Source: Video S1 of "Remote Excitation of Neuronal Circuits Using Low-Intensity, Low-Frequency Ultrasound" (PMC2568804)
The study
The authors pass low-intensity, low-frequency ultrasound through mouse hippocampal slice cultures and whole ex vivo brains, and use fluorescent indicators to test whether it affects neuronal activity.

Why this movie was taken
It is part of the calcium imaging experiments. It is a time-lapse series of confocal images, in one panel, of an organotypic hippocampal slice culture from a wild-type mouse (made at postnatal day 7–8, normally used after 7–12 days in vitro). The slice was bath-loaded with the calcium indicator OGB-1 AM (green, brighter when calcium rises), which can load both neurons and glial cells. The printed label "CA1 SP" marks stratum pyramidale, the cell body layer of hippocampal area CA1. A red "stim" label appears when the ultrasound waveform LILFU-1 is delivered (0.44 MHz bursts of 10 cycles, repeated at a rate sweeping from 0 to 100 Hz over 5 s) from a transducer below the slice. Frame interval and scale are not given.

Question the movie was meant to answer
Does OGB-1 fluorescence in the slice differ before, during and after the ultrasound stimulus, and if so, where and when?

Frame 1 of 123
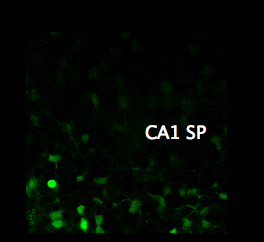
The CA1 network here combines pyramidal neurons, whose cell bodies make up stratum pyramidale, with interneurons and glia in and around that layer. In neurons, depolarization opens voltage-gated calcium channels, so spiking raises somatic calcium within milliseconds and pumps and buffers clear it over roughly a second. Astrocytes usually signal more slowly, through calcium release from internal stores. OGB-1 brightens as it binds this calcium, and the experiment asks whether ultrasound pulses, perhaps by acting mechanically on membranes or channels, can trigger such rises.

No stimulus label is present, so the slice is in its pre-stimulus state. Near the layer label, large rounded somata are faint, plausibly pyramidal cells holding low resting calcium, though weak dye uptake or depth would look the same. Farther below the label, smaller, angular cells with fine processes are brighter; they are probably a mixture of glia and interneurons, which OGB-1 AM cannot distinguish. One smooth, round cell without clear processes of its own is near saturation, possibly a damaged cell with lost calcium control or simply heavy loading, and it could hide any further rise. A single frame cannot reveal activity; these intensities are each cell's baseline.

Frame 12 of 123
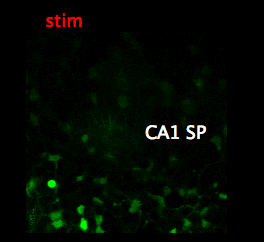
Calcium is already starting to rise in restricted parts of the network as the ultrasound label appears. Left of the layer label, where tissue was nearly dark, the neuropil brightens faintly in the last unlabelled frame, as does a second patch on the far side of the layer. In the first labelled frame both glow more strongly, fine thread-like processes appear, and one faint soma above the label more than doubles in brightness. Either the label lags the true onset by a frame or the build-up began spontaneously. Most other somata, including the bright cells below the layer, hold position and do not brighten, which argues against a focus shift.

Signal in processes more than in somata would fit calcium entering dendrites and axons through voltage-gated channels, perhaps with synaptic input, but a bushy astrocyte could look similar. A mechanical effect of ultrasound on channels is plausible but untested here.

The baseline was not still: a spindle-shaped cell and a thin process faded early, and a cell at the field's edge beyond the label more than doubled for a few frames and was clearing again, showing spontaneous transients.

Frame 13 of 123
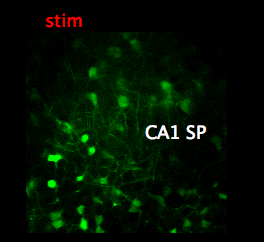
Calcium now surges through much of the CA1 network within one frame interval, while the stimulus is still on. The active area grows from a few percent to nearly half of the field, forming a roughly round zone that surrounds the two early patches. Several rounded somata in and around the layer brighten severalfold, and long, roughly parallel processes run from their side of the layer toward the smaller cells below, as apical dendrites of pyramidal neurons would. This suggests that neurons are firing and that calcium enters their dendrites as well as their somata. Process-dominated signal was therefore only the onset, and a single bushy astrocyte no longer explains it.

One cell left of the label shows bright cytoplasm around a darker centre, probably the nucleus, where calcium may lag or dye may be sparse. Compact and angular cells nearby also brighten strongly, so interneurons or glia may be participating.

Many cells at the lower and lateral margins, outside this zone, barely change and stay in place, again arguing against refocusing. Ultrasound could excite cells directly, with synapses spreading the activity; this timing cannot separate the two.

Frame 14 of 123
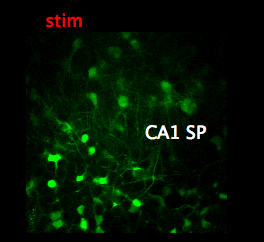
Calcium activity is still recruiting cells under the stimulus, and the new ones lie mostly at the rim of the zone lit in the previous frame, so the response is spreading outward. Below the layer, two compact cells jump to near saturation while an immediate neighbour of one stays dim, so recruitment is also cell by cell rather than a general brightening. A long, curved process lights up at the same time and leads toward one of these cells. It is probably that cell's dendrite or axon, which would favour a neuron, possibly an interneuron, though the connection is not fully visible.

On the far side of the layer, a faint soma and its descending process also appear, and another cell swells in apparent outline, probably because an adjoining soma has brightened. Cells that responded earlier mostly stay bright, whereas some fine neuropil left of the label dims slightly, as expected if thin processes clear calcium faster.

The cell left of the label keeps its darker centre, so its nucleus either excludes dye or has not taken up the calcium rise. Staggered recruitment suits synaptic or extracellular spread, but a graded direct stimulus or differing thresholds could produce it too.

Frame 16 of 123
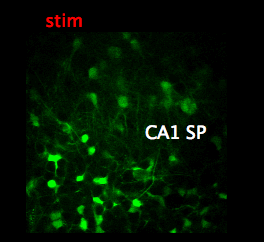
The calcium response keeps expanding outward while the stimulus continues, now slowly, and the late rises lie along its outer rim. A compact cell below the layer, a small cell under the label and a short, thick process beside a large soma all brighten stepwise over two frames, unlike the abrupt earlier jump of the pyramidal-like somata. A cell at the left margin, barely visible before, brightens mainly in the latest frame. Several processes below the layer also brighten, some curving around dark, probably unloaded cell bodies.

An advancing front of gradual rises in small cells with enveloping processes would suit astrocytes releasing stored calcium, relayed by gap junctions or by glutamate or ATP, as in the waves described in cultured astrocytes (PMC5640625). Late-recruited interneurons or a direct ultrasound effect remain possible, and OGB-1 cannot tell them apart.

The earlier responders mostly hold their calcium high, while fine processes within the layer dim slightly. Continued firing could sustain the somata, as could slow clearance from their larger volume.

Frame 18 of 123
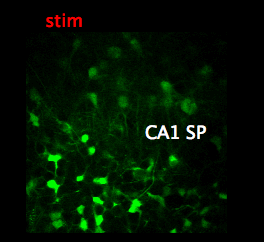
The network is splitting into two phases under the stimulus: early responders inside the lit zone begin to clear calcium while a late group at its rim is still rising. A rounded soma above and left of the label, and fainter ones farther from the layer, dim together with much of the fine neuropil. Their firing has probably slowed through adaptation, inhibition or channel inactivation, so pumps now outpace calcium entry. The active area has almost stopped growing, because loss inside balances gain at the edge.

Below the layer, the dim neighbour of an early responder climbs stepwise to near saturation, so it was delayed rather than unresponsive. A process beside the smooth round cell, the small cell under the label and the left-margin cell also keep rising. These gradual rises fit store release in astrocytes, perhaps driven by transmitter or ATP from active neurons. However, a rounded, pyramidal-like soma right of and above the label also emerges slowly, so late-recruited neurons may contribute. Opposite changes in different cells argue against bleaching as the sole cause of the dimming.

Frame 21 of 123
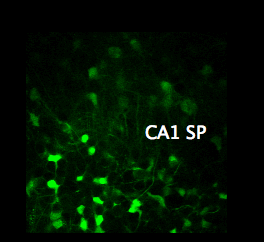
Calcium clearance now outpaces entry in many early responders, while a few outlying cells and processes are still being recruited. A rounded soma left of and above the label has lost most of its rise, and the large soma right of the label dims steadily. Both declines begin before the stimulus label disappears in the latest frame, so adaptation, inhibition or channel inactivation probably limits the response, rather than the end of ultrasound alone.

Below the layer, two adjoining small cells brighten one after the other, a compact cell at the far edge rises modestly, and a thin, straight process near the small cell under the label lights up abruptly just before the stimulus ends. It could be a neurite or a glial process. Such local onsets suggest activity relayed between cells, though delayed direct responses remain possible.

The small cell under the label has already turned from rising to falling, showing that late responses can be brief; that weakens a slow astrocytic interpretation for this cell. The brightest cells stay near saturation, where OGB-1 could hide a partial decline.

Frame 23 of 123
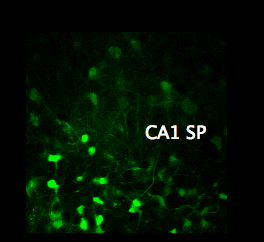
With the stimulus off, calcium clearance dominates across the network, and new rises are few and small, mainly at the left margin. The large soma right of and above the label declines steadily, and a smaller one farther from the layer, recruited late, falls close to background over the same two frames. Extrusion pumps, exchangers and store uptake probably now outpace residual entry as firing subsides.

Below the layer, the small cell under the label and the thick curved process beyond the long neurite keep dimming. In the touching pair of bright cells, the lower member drops out of near saturation while the upper stays bright, so they handle calcium separately. Such different rates argue against bleaching alone.

The long curved neurite and the oblique process left of the label remain visible, which could reflect continuing activity or slow clearance. Because decline began before stimulus offset, its continuation does not show that calcium entry depended on ongoing ultrasound.

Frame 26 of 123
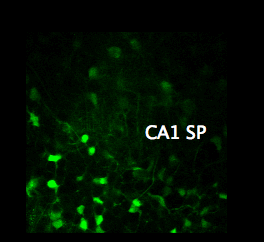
The slice is still mostly clearing calcium, but a few cells rise after the stimulus has ended, and one responds for a second time. The irregular, knobbly cell at the left edge, which had risen and largely cleared around the stimulus, nearly doubles in one frame and then climbs a little further while its neighbours hold steady or dim. Its outline would suit an astrocyte whose stores have refilled, but so quick a second onset could equally be a neuron firing late or spontaneously. A curved process of the lower left-margin cell also strengthens, and a thin process below the label's right end emerges in the latest frame, perhaps a neurite or glial branch.

Meanwhile, the large pale somata right of and above the label and the small cell under it continue to fade, as does a small cell with one slender process below the layer. Ongoing ultrasound is clearly not needed for these rises. They could be a delayed consequence of network activity or unrelated spontaneous events, which one trial cannot separate.

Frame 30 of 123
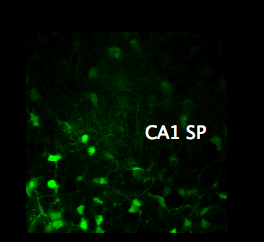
A delayed calcium rise is now spreading through a branched cell below the layer, well after the stimulus ended. Near the lower left-margin cell, a thin side branch appears first, then a thicker branch farther from the layer. By the latest frame they form one continuous, forking process reaching toward that cell, and a soma beside the bottom pair brightens too. Such stepwise filling suits an astrocyte, in which IP3-driven store release can travel from one stretch of process to the next; back-propagating spikes would normally fill a dendrite almost at once. The marker cannot exclude a neuron, and continuity with the left-margin cell is uncertain.

A soma just above the label's right half also brightens gradually, so late rises are not confined to one site. Elsewhere clearance continues: the large upper somata and the long curved neurite fade, and the knobbly cell has begun to dim. The thin process below the label's right end has also faded, so its rise was brief.

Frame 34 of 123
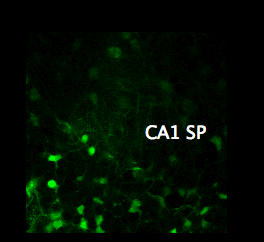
Individual cells now take turns: earlier late responders clear their calcium while a few others start rising, with no stimulus present. The soma above the label's right half and the knobbly cell at the left edge both fade to faint outlines, so their elevations were transient. Meanwhile the soma just beyond the label's right end brightens slightly, a small angular cell below the layer rises mainly in the latest frame, and a soma at the far upper edge emerges from near background. Such scattered onsets favour spontaneous or locally relayed activity over another network-wide burst, but whether the cells are neurons or glia stays open.

The forking process by the lower left-margin cell first fills further, toward that cell and along its outer branch, and then dims, its thin side branch first; the soma beside the bottom pair peaks with it. Another thin process at the edge below the left-margin cell becomes visible. Separate timing between branches fits local calcium release in an astrocyte, though not uniquely. The upper member of the touching pair has also left near saturation, and the long curved neurite keeps fading, consistent with slow recovery.

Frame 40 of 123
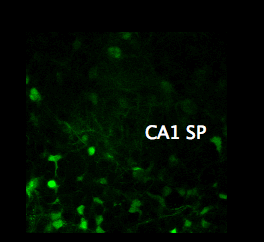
Calcium control in the slice remains local well after the stimulus: some cells and processes start new rises while others clear. An oval soma near the left edge, above the fading knobbly cell, is steady at first and then climbs over about three frames, and a cell cut off by the field's edge just above it rises more slowly. The oval soma's gradual onset could reflect store release in an astrocyte or accumulating entry during repeated neuronal firing.

Left of and below the label, one of two compact cells, no longer saturated, falls steadily to faint while its close neighbour stays bright, so recovery is set cell by cell, and uniform bleaching or focus drift fits poorly.

The cell with a single stout descending process dims in its soma while that process brightens toward the smooth round cell, mainly in the latest frame, showing that compartments handle calcium separately. Far below the label, thin, roughly parallel processes become traceable over a longer stretch from mid-interval, perhaps active axons or glial branches. The forking process at lower left has largely faded, confirming that its rise was transient.

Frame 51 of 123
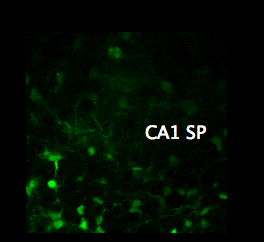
A calcium rise now passes through the stout-process cell left of the label, with no stimulus present. The stout process fills first, more than doubling within a few frames; only then does a knobbly body with short, pointed branches emerge beside the soma, as the soma itself recovers brightness. All peak within a few frames of one another, and some branches curl around a dark, probably unloaded cell. This ordered filling and enveloping shape suit an astrocyte releasing stored calcium, though the branches could belong to an adjoining cell.

The soma beyond the label's right end completes its first full transient, peaking early and then clearing; its tapering lower end rises about a frame before the soma and also clears.

The oval soma near the left edge peaks early and then steadily fades, while the thin process leading from it toward the neuropil becomes easier to trace. A slender soma above it and to its right emerges late with a descending process, and a thin curved process appears in the neuropil at the end. The compact cell left of the label keeps dimming, so earlier rises clear while new ones start locally.

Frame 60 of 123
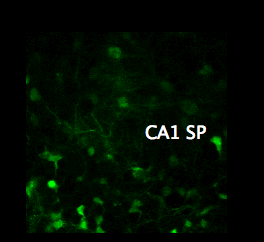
Single cells are still raising calcium without a stimulus, and at least one is doing so repeatedly. The soma beyond the label's right end, which rose and cleared earlier, stays faint at first, then climbs over several frames to its brightest level yet, with its tapering lower end rising one to two frames ahead. Its calcium stores or excitability have therefore recovered enough for a second rise. Process before soma at this pace would suit IP3-driven release travelling inward in an astrocyte; accumulating entry in a repeatedly firing neuron is less easy to fit but possible.

A rounded soma left of and above the label also climbs over about four frames early on, holds, and then slowly dims. Such a gradual onset does not single out a neuronal burst, although this soma sits among pyramidal-like cells. A soma farther up on the right emerges only late, so these events are not synchronous.

Below the layer, a compact cell brightens late, as does the soma beside the crescent-shaped process. The cell with the stout process and the slender soma near the left edge clear calcium, so the activity keeps shifting between cells. Whether it is an aftereffect of ultrasound or spontaneous remains unresolved.

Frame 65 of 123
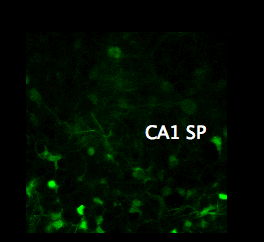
Two neighbouring cells far below the label's right end now raise calcium almost together, long after the stimulus. The compact cell at the field's edge and the fine, pointed branches of the elongated cell that face it light up first and together; the elongated cell's soma follows one to two frames later. Calcium therefore seems to enter this cell's rise through the branches nearest its active neighbour and move toward the soma. That inward spread suits an astrocyte releasing IP3-sensitive stores, and resembles the process-to-soma spread described in hippocampal astrocytes in vivo (PMC11089000). Gap-junction coupling, released ATP or a common transmitter signal could link the two; two neurons driven by the same input remain possible. Some of the thin processes I thought might be axons may be this cell's branches.

The rounded soma left of and above the label falls close to background over about four frames, and the soma at upper right also clears. Left of the layer, the curling branches by the stout-process cell sharpen again while its soma changes little, so calcium there is still handled locally.

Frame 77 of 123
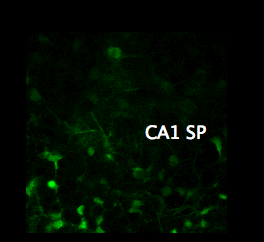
The pair of cells far below the label's right end is now clearing calcium, but in the elongated cell the signal first travels outward. Its soma peaks within a few frames while the short, pointed branches around it are already fading. A long process leading away beneath the label then fills progressively over about three frames, before soma and process dim together. Calcium has thus crossed the whole cell, from the branches facing its neighbour through the soma to the opposite process, far too slowly for a spike and as expected of regenerative IP3-driven store release in an astrocyte; slow diffusion along a neurite could look partly similar. The compact cell at the field's edge, which rose first, also declines first, so the two share timing without being locked together.

The soma beyond the label's right end falls to faint and then brightens again, its tapering lower end leading by about two frames. This third rise indicates recurrent, perhaps oscillatory, signalling, and other cells do not rise with it. Left of the label, the curling branches fade while the stout process brightens and dims again, and the upper compact cell below them slowly loses its near-saturated signal.

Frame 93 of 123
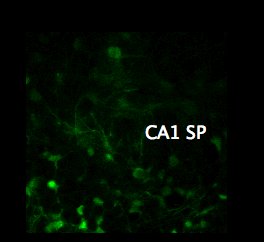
Calcium signals now travel through fine processes well after the stimulus. Below the label, a thin straight process lights up first. A bright knot touching its side follows abruptly a frame or so later, then the thick curved process extending from that knot around a dark, probably unloaded cell; the signal then weakens at the knot while persisting farther along the curve before both dim. This sequence suits calcium release passing from one process to another, perhaps between astrocytes, although a neurite exciting a separate glial branch could look similar.

The soma beyond the label's right end completes its third rise, peaking within a few frames and then clearing steadily, so its recurrent signalling has repeated recovery phases. Left of the label, an arching process gradually fills toward a star-shaped hub, and a small soma above it emerges midway. Later, a soma between hub and label brightens with faint processes beside it, and forked branches at lower left regain signal. The stout-process cell fades meanwhile, so activity remains asynchronous. Without a longer pre-stimulus baseline, spontaneous signalling and an ultrasound aftereffect cannot be separated.

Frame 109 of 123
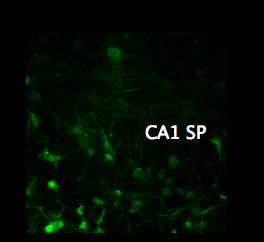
Individual cells are still signalling repeatedly, and three at the left now raise calcium within a few frames of one another. The soma beside the bottom pair climbs fastest, to near saturation; the pointed, curling branches beside the stout-process cell brighten almost together with it over the last three frames, and what is probably the same knobbly cell seen earlier at the left edge reappears. All three have risen before, so their recurrence suits astrocytes releasing refilled stores, perhaps linked by ATP or gap junctions, though they lie well apart and chance overlap is possible.

The soma beyond the label's right end rises a fourth time, less strongly, with its tapering lower end, and is already clearing at the end, which supports slow oscillatory signalling. By contrast, a compact cell below the layer lights up abruptly midway and then fades over the next few frames, which better suits a short neuronal burst. Far below the label, forked processes fill later, and near the lower edge a thin process brightens at the end. The arching process and left-margin cell clear meanwhile, so no network-wide response like that during ultrasound has returned.

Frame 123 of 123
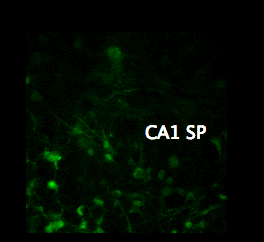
Calcium in the stout-process cell now moves from its fine branches into the cell body. The curling branches are already bright, then the soma and, about a frame later, the stout process climb over a few frames, and a thin extension fills toward the smooth round cell. All three peak close together and then decline, the stout process fastest and the soma slowest. In the earlier rise the stout process led instead, so the signal can start at different ends. Shared peaks make it more likely that branches and soma belong to one cell, and suit store release travelling through an astrocyte, though two coupled cells remain possible.

The knobbly left-edge cell clears to near background, and the soma beside the bottom pair falls to about half. A cell cut off by the left edge rises to its highest level, not its first rise. The soma beyond the label's right end fades, completing its fourth rise. A curved process below the star-shaped hub fills midway and fades again. Late on, a thin descending process near the lower edge brightens while the oblique process beside it dims.

The slice therefore ends with asynchronous, local signalling. Only the stimulus period brought near-simultaneous recruitment of many pyramidal-like cells, but one trial without a sham control cannot prove that ultrasound caused it.

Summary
In CA1, spiking opens voltage-gated calcium channels in neurons, while glia can release calcium from stores; pumps and store uptake then clear it. OGB-1 reports both. Before the stimulus (frames 1–10), most pyramidal-like somata were faint and some smaller cells below the layer were brighter. Calcium rose first in two neuropil patches, faintly in frame 11, one frame before the stimulus label, and more in frame 12. In frame 13 it jumped in many somata and apical-dendrite-like processes across nearly half of the field. Recruitment then spread outward through frames 14–19, cells at the rim rising later and more gradually. Early responders inside the zone were clearing by frame 18, before the label disappeared at frame 21, so adaptation, inhibition or channel inactivation probably limited the response. Clearance dominated around frames 21–26. From frames 26–123, single cells and branches rose and fell asynchronously, including a forking process (frame 30) and a neighbouring pair (frame 65), in one of which calcium crossed from facing branches to soma to the opposite process. Such slow spread suggests astrocytes, but the dye cannot identify them. No comparable network-wide response returned.

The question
The movie answers this partly. Fluorescence clearly differs: mean signal is flat and low to frame 10, about three times higher at frame 17, and then falls, still somewhat above baseline at frame 123. The increase is strongest in a round zone in and around stratum pyramidale, centred left of the layer label; cells far to the right and lower right change little. Lateral position is stable and unresponsive cells stay sharp, which argues against refocusing as the main cause. However, the first rise precedes the label by a frame, so either the label is placed late or the event began on its own. In the companion vesicle-release movie the signal rises only three frames after its label appears. An edge cell also flashed spontaneously around frames 9–11. The movie does not prove that ultrasound caused the rise, separate direct from synaptic activation, or show whether late signals are an aftereffect. BAPTA-based dyes can themselves induce slow calcium spikes in cultured neurons (PMC2835761). There is one trial, a short baseline and no sham.

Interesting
1. The soma beyond the label's right end rose four times, peaking near frames 43, 62, 82 and 104, about 19–22 frames apart, and its lower end led the soma in the first three. If the nine labelled frames span the 5 s sweep, that is roughly every 11–12 s. This could be an oscillating calcium store or repeated neuronal bursting. I am confident of the recurrence but unsure of the mechanism. Patch recording, an astrocyte marker and store depletion with cyclopiazonic acid would help, with long unstimulated baselines.

2. In the stout-process cell, the stout process rose before the curling branches in frames 38–48, but the branches rose first in frames 107–114. Calcium release may start at different sites in one astrocyte. I am fairly sure of both orders, less sure that it is one cell. Single-cell dye filling, faster volume imaging and IP3R2-knockout slices would test it.

3. A large soma far above the layer label, near background in frame 12, jumped in frame 13 with the others but never recovered, creeping up until about frame 90 before easing slightly. It may have lasting calcium elevation from persistent firing or impaired clearance; slow drift in depth is possible. My confidence in the cause is low to moderate. Ratiometric imaging, a viability dye and sham stimulation would test it.

